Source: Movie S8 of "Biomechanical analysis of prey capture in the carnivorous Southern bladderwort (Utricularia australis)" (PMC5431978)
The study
The authors place single, cut-off underwater suction traps (bladders) of the aquatic plant Utricularia australis in small water-filled cuvettes with live water fleas, Ceriodaphnia dubia, a natural prey species. They film the encounters to relate the animal's position and behaviour to the movement of the trap.

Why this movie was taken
It is event 8 of 14 recorded trap-prey encounters, with animals and trap entrances of different sizes. Single greyscale view from the side through a stereo microscope with a cold light source; no stain or fluorescent marker. The trap is hollow with translucent, flexible side walls; its entrance is closed by a trapdoor bearing trigger hairs. In the paper's figures entrances face left; the orientation in this file is not stated and may differ. Recorded at 10,000 frames per second (0.1 ms per frame), played at 10 frames per second; 466 frames, so about 47 ms if no frames were dropped or repeated. No clock or scale bar is visible; the animal is about 0.5 mm long.

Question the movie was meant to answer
How do the animal and the parts of the trap move during the encounter, and how fast?

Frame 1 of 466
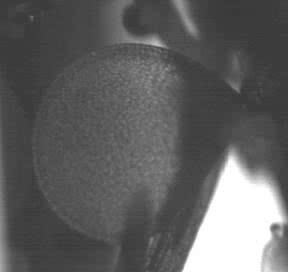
The system is a bladderwort trap, a hollow plant organ that works as a spring-loaded suction pump, with a water flea beside it. From other work, glands in the trap pump water out over tens of minutes to hours. This lowers the internal pressure, draws the flexible side walls inward and stores elastic energy in them. The trapdoor, curved outward, holds against this pressure difference until a trigger hair is disturbed. It then buckles inward within about a millisecond, the walls spring back, and water and prey rush in before the door recloses. The recording asks how fast these parts move and whether the animal's behaviour sets them off.

Here the trap is seen broadside, its near wall finely textured, probably by its cells and glands. The water flea shows a small head with a dark spot, probably its compound eye, above a rounder carapace; much of its body lies outside the view. It is beside the trap, probably on the entrance side, but the door and trigger hairs cannot be made out in the shadow. Nothing in this frame shows firing, so the trap is presumably set. A broadside view hides how deeply the walls are drawn in, so the stored energy cannot be judged.

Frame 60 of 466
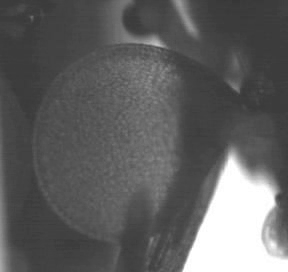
The water flea swims headfirst toward the probable entrance of a trap that has not fired. In about 6 ms its head advances by roughly 40% of its body length, bringing the rear of the rounded carapace into view. Taking the body as 0.5 mm, that is about 0.2 mm, or 30–40 mm/s on average, and the last third is slower than the first.

This slowing fits a glide after a swimming stroke: in water fleas the second antennae row the body forward and drag quickly brakes it between strokes. The antennae are not visible here, so the stroke is inferred. Suction is an unlikely cause, since it should speed the animal up as it nears the door, and the trap's outline and wall texture stay unchanged.

The head now overlaps the edge of shadowed tissue near the entrance, but contact with it, or with a trigger hair, cannot be judged.

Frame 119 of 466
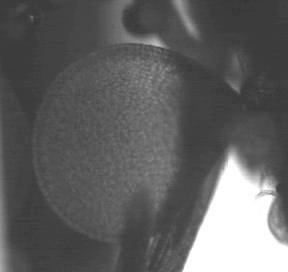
The water flea is probably recovering between swimming strokes beside a still-set trap. A slender appendage, probably a branched second antenna, first lies folded back along the carapace. Over about 3 ms it then swings forward until it stands out from the side of the body. Its tip at first trails toward the tail and then straightens, as expected if water drag bends a flexible limb moving forward. In water fleas generally, folding the bristles on this return stroke reduces drag; the bristles are not resolved here.

The carapace keeps creeping forward and slightly away from the trap's flank, covering much less distance than in the previous interval. This supports the earlier inference of a glide after a power stroke: the animal is coasting while the antenna resets.

The trap's outline and wall texture do not change, so there is no sign of suction. The antenna now reaches the shadowed tissue near the probable entrance and could brush a trigger hair, but the view cannot show contact.

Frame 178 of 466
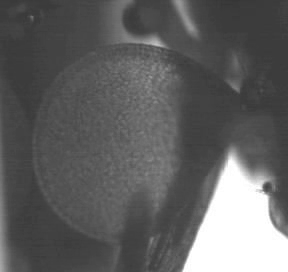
The water flea is probably turning slowly about its own axis beside a trap that is still set. Over about 6 ms a dark, round body emerges from the shadow at the base of the antenna and shifts steadily toward the trap. The carapace flank beside it barely moves sideways, and its outline narrows and tapers. A straight glide would carry these parts together, so a roll or yaw fits better; leftover spin from an uneven stroke, or the animal steering, could cause it.

The dark body may be the compound eye, but it could be the thick antennal base seen nearly end-on. The antenna shortens from a solid limb to a few fine filaments, probably its bristles, as if now pointing partly along the line of sight. It does not sweep tailward and the body does not surge, so no new power stroke is evident.

The trap's outline and wall texture stay unchanged. If the animal is touching a trigger hair, which this view cannot show, that contact has not yet visibly fired the trap.

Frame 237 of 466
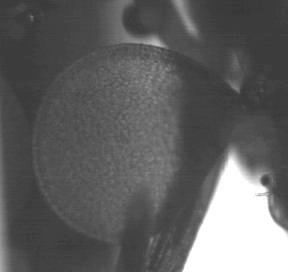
The water flea is probably starting a new power stroke that drives it toward the entrance of a trap still set. At first the head and carapace only creep forward together, so the turn inferred earlier has mostly ended. In the last 1–2 ms, the fine filaments, probably bristles of the second antenna, sweep tailward while the body moves forward faster. These opposite movements fit rowing: the antenna pushes water back, and the reaction drives the animal ahead. Suction should instead draw body and bristles the same way, and the trap's outline and wall texture remain unchanged.

The filaments now separate from the dark round body, which travels with the head inside a paler rim. This favours the compound eye over an antennal base, though it is not decisive.

The advance over 6 ms is small, less than the eye's diameter, so the stroke has only begun. Contact with a trigger hair still cannot be seen.

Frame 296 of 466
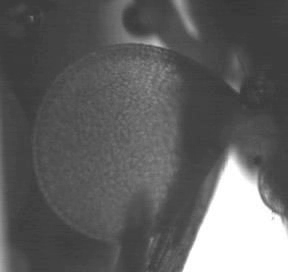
The water flea carries through the power stroke begun earlier and rows its head into the shadowed tissue at the probable entrance, while the trap still appears set. The bristles of the second antenna sweep from beside the head back along the carapace until only their tips show near its rear. Meanwhile the eye and carapace move forward together by about two eye diameters. This settles the dark body as probably the compound eye, since an antennal base should not stay so fixed to the head through the stroke.

The animal speeds up throughout, advancing roughly three times as far in the last millisecond as in the first. Continuing thrust could do this as the antenna pushes against the water. The late rise could also include the first suction, but the bristle tips still trail tailward and the trap wall shows no clear recoil; a small recoil could be missed broadside.

The eye dims as the head passes into the shadow, where trigger-hair contact is increasingly plausible but still unseen.

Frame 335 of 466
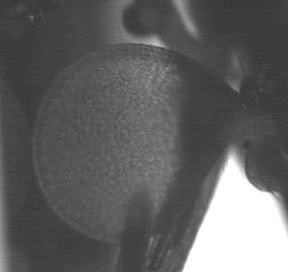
The water flea finishes its power stroke and glides its head deeper into the shadow at the probable entrance, with no sign that the trap has fired. The eye and carapace advance together by about another two eye diameters in 4 ms. For roughly the first 1.5 ms the animal holds about 45 mm/s (taking the body as 0.5 mm). It then slows to about half that by the end and is still slowing, as expected when thrust ends and drag takes over.

The late acceleration noted before was therefore probably rowing alone: suction from a fired trap should have carried the animal inside within a few milliseconds. The trap's outline and wall texture are also unchanged.

The fine bristles of the second antenna stand off the rear of the carapace while the speed holds and later lie close along it, consistent with the end of the backstroke.

The head ahead of the eye is hidden among the entrance tissues, so it may already be brushing trigger hairs. If so, that contact has not visibly released the door.

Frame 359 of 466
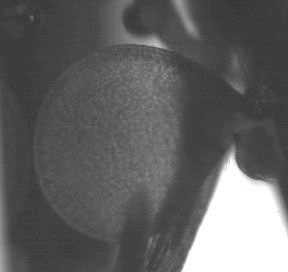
The trap has very probably fired, and the water flea is being sucked toward its entrance. For about 1.6 ms the animal barely drifts while the trap outline holds. In the last 0.8 ms its eye and carapace lurch toward the trap, more sideways than along the earlier swimming path. The eye covers roughly its own diameter in the final 0.4 ms, a speed about ten times the preceding drift. No antennal stroke accompanies this, and the head moves farther than the carapace flank, as expected if inflow is fastest near the mouth.

The plant moves at the same time: the trap's outer margins draw slightly inward, the wall texture changes, and tissue around the entrance shifts toward the animal. Inward margins fit firing, because side walls springing outward, toward and away from the viewer, should shorten the broadside profile.

The door has presumably buckled inward, but neither it nor the contact that released it is visible. The head's position makes trigger-hair contact likely.

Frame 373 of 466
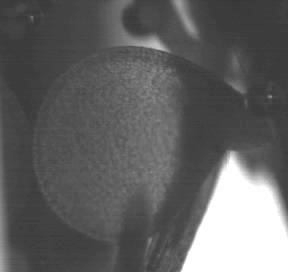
The trap swallows the water flea: within about 1.2 ms inflow pulls the visible part of its body headfirst into the shadowed entrance. The eye is lost first, after about 0.5 ms, by when it moves at roughly 250–300 mm/s (taking the body as 0.5 mm), several times the swimming speed. The carapace flank follows, shrinking to a thin sliver about 0.5 ms later and then vanishing. No antennal stroke is visible, so suction best explains the entry and supports the earlier inference of firing.

The dark, speckled tissue beside the entrance, probably a trap appendage, bends toward the mouth as the animal passes, then springs back. Flow or contact with the carapace could have bent it.

The trap's upper margin sinks about 13 µm in the first millisecond, consistent with side walls bulging as the lumen fills, while its rear margin relaxes outward. The upper margin then almost stops in the last 0.3 ms, once the body has gone into the mouth. The animal may therefore be obstructing the inflow; water fleas of this species are thought able to block small entrances of this bladderwort (PMC9223663).

The door stays hidden and the animal cannot be seen through the wall, so neither full passage nor door closure is shown.

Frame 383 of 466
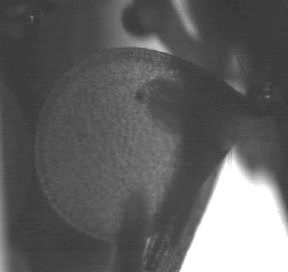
The water flea's head has entered the trap lumen, which confirms that the trap fired and its door opened. For the first 0.5 ms the animal is hidden in the shadowed entrance. A rounded silhouette then emerges against the lit wall, led by a dark spot, probably the compound eye, so it enters headfirst.

From where the eye was lost to where it reappears, the head averages only about 250 mm/s, no faster than at entry. In the last 0.3 ms it advances at nearly 0.9 m/s, scaling from the likely body size. The burst therefore comes as the head clears the inner side of the entrance. Nothing resembles a rowing stroke. For comparison, inflowing water in another bladderwort, U. inflata, peaks near 1.5 m/s (PMC4717191).

The trap's walls follow the same rhythm. While the animal is hidden, the upper margin barely sinks and the wall texture hardly moves. As the head emerges, the upper margin sinks faster and the rear margin draws inward by about 15 µm. A body wedged in the mouth and then slipping free would explain both the pause and the burst, although a second recoil pulse of the elastic walls themselves is possible. Inflow has clearly not ended.

The rear of the body remains in shadow, so complete passage is not shown, and the door and its reclosure stay hidden.

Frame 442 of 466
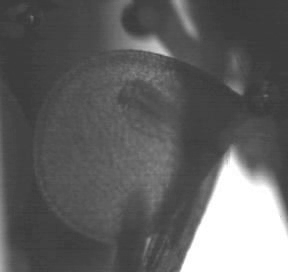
The trap finishes its suction, and the water flea comes to rest with its head in the lumen, facing the rear of the trap. Within 1 ms the head advances only about two more eye diameters, far less than its burst speed would carry it, and most of that speed is lost in the first 0.3 ms. It then holds almost still for about 5 ms.

The side walls probably spring apart fastest while the head is already braking: the upper margin sinks and the near wall's texture shifts most rapidly during about 0.6 ms. The head therefore stops before inflow is spent. The jet may spread out and lose force on leaving the narrow mouth, or the animal may meet an inner wall.

The body turns from a dark silhouette into a paler form crossed by an oblique dark band, possibly the gut, so it probably also rolled or changed depth. No antennal stroke is visible.

The trap's margins settle in the same millisecond, putting most of the filling within about 4 ms of the first lurch. The upper margin overshoots slightly, then settles about 45 µm lower than before firing, roughly 3% of the trap's height. The lower margin shifts far less and the rear margin returns nearly to its original place, so the outline has really shortened; rocking of the whole trap can explain only a small part.

About one body length of the animal now shows in the lumen and the water outside is clear of it, so it has very probably passed the outer mouth. Its tail end may still lie in the shadow near the door, whose reclosure is not shown.

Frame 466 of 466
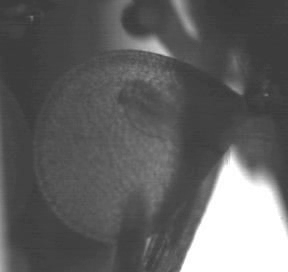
The trap and its catch stay essentially at rest for this last 2.4 ms, about 11 ms after the first lurch. The water flea's head holds its place in the lumen and the trap margins do not move, so no appreciable inflow or wall recoil remains. This supports the earlier view that the suction was spent within about 4 ms.

The oblique band in the body appears shorter and its lower carapace edge slightly clearer, perhaps from a slow residual roll or small change in depth. No swimming stroke is visible, but 2.4 ms is too short to tell whether the animal is stunned, confined or between strokes.

The tail end of the animal and the door remain in shadow. In a recorded U. vulgaris capture the door was fully reclosed 6.4 ms into the recording's sequence (PMC4717191), so this one has probably shut unless the tail still lies across it. Resetting by water pumping takes far longer than this recording, so its absence here says nothing about the trap's recovery.

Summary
A bladderwort trap stores elastic energy in its walls. From other work, glands pump water out beforehand, and touching a trigger hair makes the door buckle so that water and prey rush in.

Here the trap showed no sign of firing for about 35 ms while a water flea approached headfirst. The animal glided at 30–40 mm/s (0–6 ms), recovered its probable second antenna and probably turned (6–18 ms). It then rowed its head into the shadowed entrance region (about 22–31 ms), reaching about 45 mm/s, and slowed as it glided deeper.

At about 35 ms the animal lurched toward the trap without a visible stroke, and the trap margins and wall texture began to shift at the same time. The visible part of the body was gone by about 37 ms. While it was hidden in the entrance the walls almost stopped moving. At about 38 ms the head burst into the lumen, and the walls then moved again, faster than before. The head had nearly stopped, and the walls had settled, by about 39 ms. The animal and trap then stayed almost still until the end at 46.5 ms. The upper trap margin finished about 45 µm lower than it began, while the lower and rear margins ended almost where they started. The shortened outline is as expected if the side walls had sprung apart.

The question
The movie answers this partly. The animal's motion is clear: it swims in at tens of mm/s (frames 1–335), is pulled in at roughly 250–300 mm/s (frames 359–364), averages about 250 mm/s while hidden, and enters the lumen at nearly 0.9 m/s (frames 380–383). It then loses most of that speed within about 0.3 ms. These speeds depend on an assumed 0.5 mm body length and on motion in the image plane.

The trap's motion is only indirect, but its timing is clear. Its margins and texture start to change near frame 353. The upper margin sinks in two steps of similar size, over about 1.7 ms and 0.9 ms, separated by a near-pause of about 1 ms; most filling probably ends within about 4 ms. The broadside view cannot measure wall bulging. The door, the trigger hairs and their contact with the animal stay hidden, so door speed, trigger delay and reclosure are not answered.

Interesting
First, the water flea's head lay among the entrance tissues for about 5 ms before the trap fired, and the animal was nearly drifting by then. The trigger may need a particular hair or enough deflection, or the head may simply not have reached a hair. I have low confidence. Deflecting single hairs with a force probe while filming the door would test this.

Second, the captured animal showed no visible swimming stroke during suction or the following 7 ms. Capture may outrun its escape response, or flow may pin or stun it; an ordinary pause between strokes is also possible. The absence of a visible stroke is moderately certain, its cause is not. Longer recordings, and matched flow pulses without a trap, would help separate these.

Third, the wall recoil paused while the animal was inside the entrance and resumed as its head came through. The body probably plugged the mouth for about 1 ms and then slipped free; a natural second pulse of the elastic walls is the main alternative. I am confident of the pause and moderately so of the plug. Firing the same trap with no prey, and with prey of different sizes, would test it. The head also braked before the walls had finished moving, so loss of suction alone does not explain its stop; spreading of the jet or contact with a wall could, and tracer particles would distinguish them.

